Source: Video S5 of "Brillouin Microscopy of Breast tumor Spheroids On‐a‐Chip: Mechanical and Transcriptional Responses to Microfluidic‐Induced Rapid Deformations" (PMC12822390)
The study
The authors push spheroids of MCF10.DCIS.com cells (a human model of breast ductal carcinoma in situ) through narrow microfluidic channels and examine their shape, mechanics, gene expression and invasion afterwards.

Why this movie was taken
It follows a spheroid caught downstream after one cycle through the device (eight constrictions, each 40 µm wide, flow 3 ml/h). The capture zone has traps with a central gap of 40 µm, where flow and pressure are lower; the two curved outlines are the walls of one trap. Single panel, transmitted light (listed as brightfield), no fluorescent marker shown. A companion movie, Video S6, shows the same spheroid in GFP-H2B (nuclei); the grey image here fits S5 better, but this is not certain. 35 frames, printed clock 0 to 142.8 s, about 4.2 s apart. Scale bar 100 µm.

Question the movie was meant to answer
What shape does a spheroid have when it reaches the trap after the constrictions, and does that shape change with time while it is held there?

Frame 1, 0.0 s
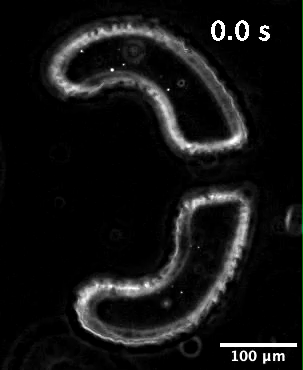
The experiment follows a breast tumour spheroid, a ball of MCF10.DCIS.com cells modelling ductal carcinoma in situ, after one pass through eight 40 µm constrictions. In such clusters, cadherin junctions join neighbouring cells, while cortical actomyosin and the stiffer nuclei resist squeezing. Under fast loading, a spheroid generally behaves as a viscoelastic body: cells stretch and fluid shifts at once, and elastic stress stored in cortex and junctions drives quick recoil afterwards. If cells slide past one another or junctions remodel, part of the deformation persists, and recovery takes minutes or longer. The trap tests which response dominates: its walls should hold the spheroid in slower flow while medium escapes through the central gap, although residual pressure there could still press tissue into the gap.

At 0.0 s no spheroid has arrived. The cup between the two walls and the gap itself hold no multicellular mass, only faint rings that are probably out-of-focus single cells or debris, so medium can presumably pass freely. A rounded object lies just downstream, but its identity is unclear. This frame therefore gives the empty reference and says nothing yet about spheroid shape; the first shape seen at capture will already include any recoil that took place on the way from the last constriction.

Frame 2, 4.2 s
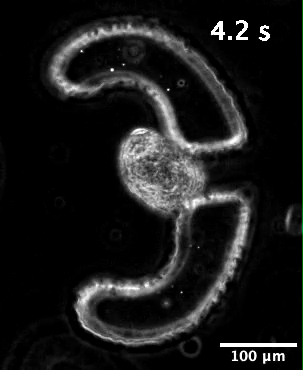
The spheroid has arrived and lodged against the trap within one 4.2 s interval, so its transit and any recoil on the way went unrecorded. It is still clearly elongated, about 130 by 97 µm (a ratio near 1.3), with its long axis running obliquely from a bright-capped end toward the corner of the lower wall, and its lower upstream flank is flattened. In another movie from this device (Video S1), a spheroid inside the constriction is drawn into a rod about four times longer than wide. If this one was stretched similarly, most of the elongation has already gone, which fits fast elastic recoil of cell cortices and stretched junctions, but some deformation remains. Its shape before entry is unknown, so part of the oblongness could be original.

The trap is now deforming it too: a blunt nose of tissue bulges about 25 µm into the gap, probably pushed by residual pressure while the wall corners hold back the rest. Its outline is continuous and no cells are visibly shed, suggesting that cell–cell adhesion survived. The bright cap could be a surface cell or bleb. Later frames must separate residual elongation from this new indentation.

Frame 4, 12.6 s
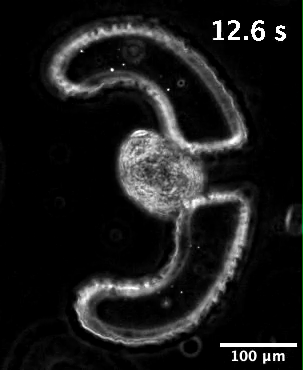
The held spheroid is rounding up quickly. Over these 8.4 s its width grows by about 5–6 µm, to 103 µm, its long axis shortens by about 3 µm, and their ratio falls from about 1.33 to 1.25. The flattened lower flank moves out by about 5 µm, the capped end draws in by 2–3 µm and the nose backs out of the gap by 1–2 µm. Elastic stress left in cortices and stretched junctions is probably still pulling the tissue toward a sphere, slowed by viscous drag inside and between cells.

The companion GFP-H2B movie of this spheroid supports real tissue strain rather than a rigid turn: nuclei converge by about 4% along the long axis and spread by about 6% across it, turning by only about 1°, while the whole body also shifts about 4 µm, mainly toward the lower wall.

Tissue does not creep into the gap, so residual pressure no longer dominates. The bright cap persists and no cells are shed.

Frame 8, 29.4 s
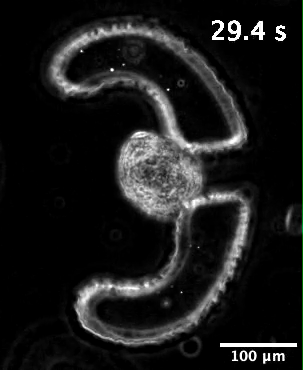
The spheroid keeps rounding, but more slowly, while it settles as one cohesive body. Over 16.8 s its width grows by another 3–4 µm, the long axis shortens by about 2–3 µm, and the ratio drops from about 1.25 to 1.18. The lower flank again moves farthest, about 4 µm outward, while the capped end draws in by 1–2 µm and the nose backs out by about 1 µm. A shared shift of about 2 µm, mainly toward the lower wall, accompanies this.

In the companion GFP-H2B movie the nuclei again converge along the long axis (about 2%) and spread across it (about 3%), with almost no rotation. Neighbouring nuclei stay together, so cells appear to change shape in place rather than slide past one another. A slowing recovery with kept neighbours fits a viscoelastic solid: elastic cortices and junctions drive it, and internal friction sets the pace.

The blunt nose persists without creeping forward, consistent with a balance between pressure and tissue resistance. Because the walls still hold the spheroid, this indentation could be elastic or lasting.

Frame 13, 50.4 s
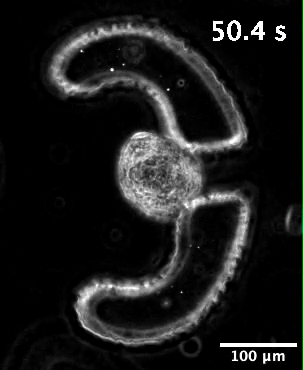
The spheroid's rounding is now in its slow tail. Over 21 s the lower flank still moves out by about 2 µm and the width grows by 1–2 µm, bringing the ratio down only from about 1.18 to 1.15, while the blunt nose and bright cap hold still to within about 1 µm. The stored elastic stress is therefore probably nearly spent, and the pressure left in the trap is balanced by wall contact and by tension in cortices and junctions.

The companion GFP-H2B movie shows that this was achieved without visible cell rearrangement: nuclei that can be followed from capture have nearly all kept their neighbours. In spheroids aspirated into channels, elastic bulging is followed by viscous creep, and when released they retract mainly elastically over tens of seconds (PMC10045894). The recovery here is on a similar timescale, and no creep into the gap is measurable, so the load is probably too small, or the wait too short, to drive flow.

The fine pattern in the darker core shifts subtly. The remaining oblongness may be held by the walls, so it cannot yet be called permanent deformation.

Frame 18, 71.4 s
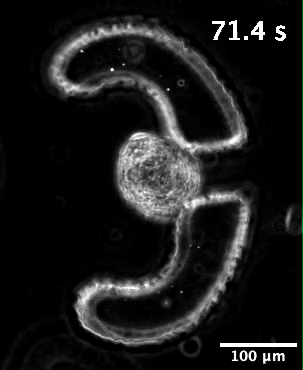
The spheroid's rounding has almost run out: since capture its length-to-width ratio has fallen from about 1.33 to 1.15, with a time constant of roughly 12–15 s, and over these 21 s it changes by no more than about 0.015. The nose retreats a further 1–1.5 µm from the gap and the upstream side moves out by about 2.5 µm. Nuclei in the companion GFP-H2B movie shift upstream together by about 1.2 µm and turn by about 1°, so small reseating of the whole body now outweighs rounding, perhaps as the pressure holding it eases slightly. There is still no creep of tissue into the gap and no cell shedding.

Inside, the dark core becomes slightly paler and more mottled. The trap walls stay equally sharp, so a microscope refocus is unlikely. The slight turning, or vertical settling, would bring different cell layers into focus and probably explains it, although small movements within cells cannot be excluded. Nuclei that can be followed keep their places relative to one another, so neighbour exchange is not seen.

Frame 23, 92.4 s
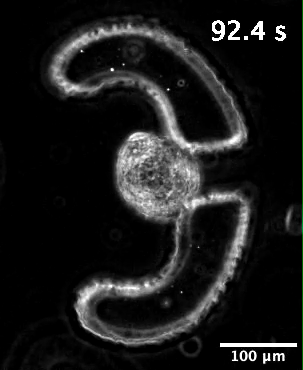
The spheroid holds its rounded shape for another 21 s. The nose in the gap stays within about 1 µm, while the upstream side and capped end move out by about 1 µm. Nuclei in the companion GFP-H2B movie turn together by only about 1.4° and keep their arrangement, so this is small reseating rather than cell rearrangement. Cortical tension and intact junctions still seem to balance the load, with no measurable creep into the gap.

Medium is apparently still moving around it. A small elongated body, probably a stray cell or debris, appears near the lower wall at 79.8 s, lies between that wall and the spheroid at 84.0 s, and is gone by 88.2 s. If both sightings are one object, it travelled nearly 60 µm in 4.2 s, toward the spheroid and gap. That supports residual flow as the force pressing the tissue; nothing shows the object detaching from the spheroid.

The core stays about as pale as at 71.4 s while its fine mottling keeps shifting. The slight turning fits this, but movements within cells are not excluded.

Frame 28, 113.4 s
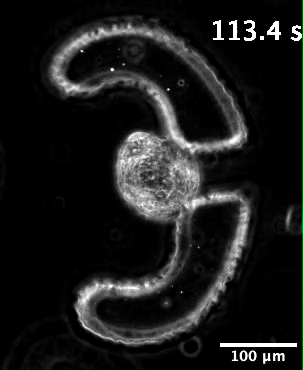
The spheroid holds its shape for another 21 s, with its nose and upstream side still to within about 1 µm. After nearly 110 s in the trap, pressure and tissue resistance still appear balanced, with no measurable creep into the gap or further rounding. Any slow recovery by cell rearrangement must be smaller than this or need longer, and the walls may themselves be preserving the remaining asymmetry.

The capped end does change: the cap moves out by nearly 1 µm, and its thin, sharply bounded lens is becoming a thicker, smoother dome. Local swelling or loosening of a surface cell could do this, as could a slight turn of that end.

Inside, the core's fine mottling keeps changing. Nuclei in the companion GFP-H2B movie turn together by less than 1° and hold their arrangement, so cells are not flowing; organelle movement or a small change of the layer in focus remains possible.

Faint, blurred bodies appear briefly, upstream of the spheroid at 100.8 s and beyond the trap at 105.0 s. They are probably debris or stray cells in medium that is still flowing, but nothing shows that they are one object or came from the spheroid.

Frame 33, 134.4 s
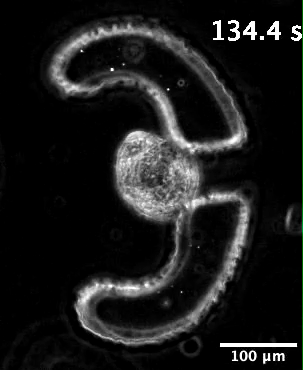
The spheroid still behaves as one cohesive, load-bearing body, and its main change is local: the capped end bulges out by another 1–2 µm, its cap now a broad, smooth dome, while the nose and upstream flank stay within about 1 µm. This slightly lengthens the body, the opposite of rounding. The bulge could be slow swelling of a surface cell or bleb, or tissue shifting as the spheroid reseats; nothing here reports which. There is no creep into the gap and no shedding, so tissue tension and wall contact still appear to balance residual pressure after about 130 s. Nuclei that remain trackable in the companion GFP-H2B movie hold their arrangement, so neighbour exchange is not seen.

Inside, the core darkens again. Curved bands following the upstream surface, present since capture, stand out deeper in the tissue from about 126 s. Flattened outer cells, common in spheroids, could produce such layering, but so could diffraction at the curved edge. The trap walls also change slightly in the image at that moment, so the bands do not by themselves show cells rearranging.

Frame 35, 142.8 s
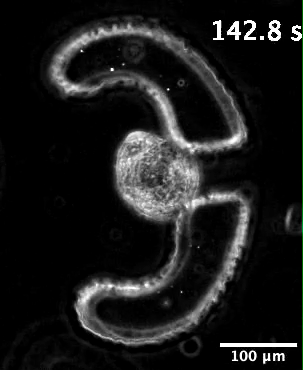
The spheroid does not measurably change over these last 8.4 s: its outline, the nose in the gap and the domed cap hold still, and no cells are shed. The dark core and the curved bands along the upstream flank also persist, though the bands still cannot be assigned to flattened cells.

Across about 138 s in the trap, the spheroid has rounded from a length-to-width ratio near 1.33 to about 1.15, nearly all within the first 50 s, and then held that shape apart from micrometre-scale reseating and a slow bulge of the capped end. Recovery from the constrictions was therefore not complete at capture. Its later part ran over tens of seconds, probably driven by elastic tension in cortices and junctions and slowed by friction within the tissue; nuclei in the companion GFP-H2B movie largely keep their neighbours, so cell rearrangement is not needed to explain it. Without the shape before the constrictions or after release, the remaining oblongness could be original, lasting deformation or imposed by the trap. A stable outline also says nothing about nuclear damage or changed gene expression.

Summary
The spheroid behaves as a cohesive viscoelastic body that finishes rounding up while it is held. The trap is empty at 0.0 s. By 4.2 s the spheroid is lodged against the walls, still elongated (about 130 by 97 µm), with a blunt nose pressed about 25 µm into the gap. Its length-to-width ratio then falls from about 1.33 to 1.25 at 12.6 s, 1.18 at 29.4 s and 1.15 at 50.4 s, with a time constant of roughly 12–15 s, and afterwards stays nearly flat. The width grows by about 10–11 µm in the first 50 s, mostly by the flattened lower flank moving outward, and no cells are visibly shed.

The companion GFP-H2B movie of the same spheroid shows the nuclei converging by about 7% along the long axis and spreading by about 11% across it by 50 s, with little rotation and nearly all followed neighbours kept. Cells therefore seem to recover their shapes in place. Later changes are small: the nose and upstream side each shift 4–5 µm away from the gap between 12.6 and 142.8 s, nuclei turn together by about 4° after 50 s, and the capped end slowly bulges.

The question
The spheroid reaches the trap as a compact but clearly elongated body, not a 40 µm wide rod, and its shape does change while it is held: it rounds quickly at first, then plateaus by about 50–70 s at a ratio near 1.15. Much of the recovery probably happened before capture, unrecorded, but a measurable part happens in the trap. The likely driver is elastic tension in cortices and junctions working against internal friction; the movie shows the motion, not the force. Elsewhere, spheroid tongues released from suction retract mainly elastically over tens of seconds (PMC10045894), while lumen-free ovarian cancer spheroids leaving a constriction recover slowly and incompletely (PMC11949850). The shape before the constrictions and after release is missing, so the remaining oblongness could be original, lasting or imposed by the walls.

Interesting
1. The nose retreats rather than creeping forward, while the free flanks expand. Stored elastic stress, falling pressure and reseating could all contribute. The rounding is certain, the share of each cause is not. Hold and then step the trap pressure while tracking nuclei, with and without ROCK inhibition, to separate active tension from passive recoil.

2. The bright cap first draws inward with the rounding, then from about 70 s moves out again by 3–4 µm at its most curved part and turns from a thin lens into a smooth dome. Typical blebs expand in 10–30 s and retract over 1–2 min (PMC4632591), so slow swelling of a surface cell or a stalled, damaged bleb seems likelier, though a slight turn of that end is possible. Confidence is low. Use membrane and actin labels with a dye that enters damaged cells, and include unsqueezed spheroids.

3. The core's fine texture keeps changing after the outline settles, which could reflect slight turning, organelle movement or a change of the layer in focus. The change is clear, its meaning uncertain. Fast confocal imaging of nuclei and mitochondria, with and without ATP depletion, would separate active from passive movement.

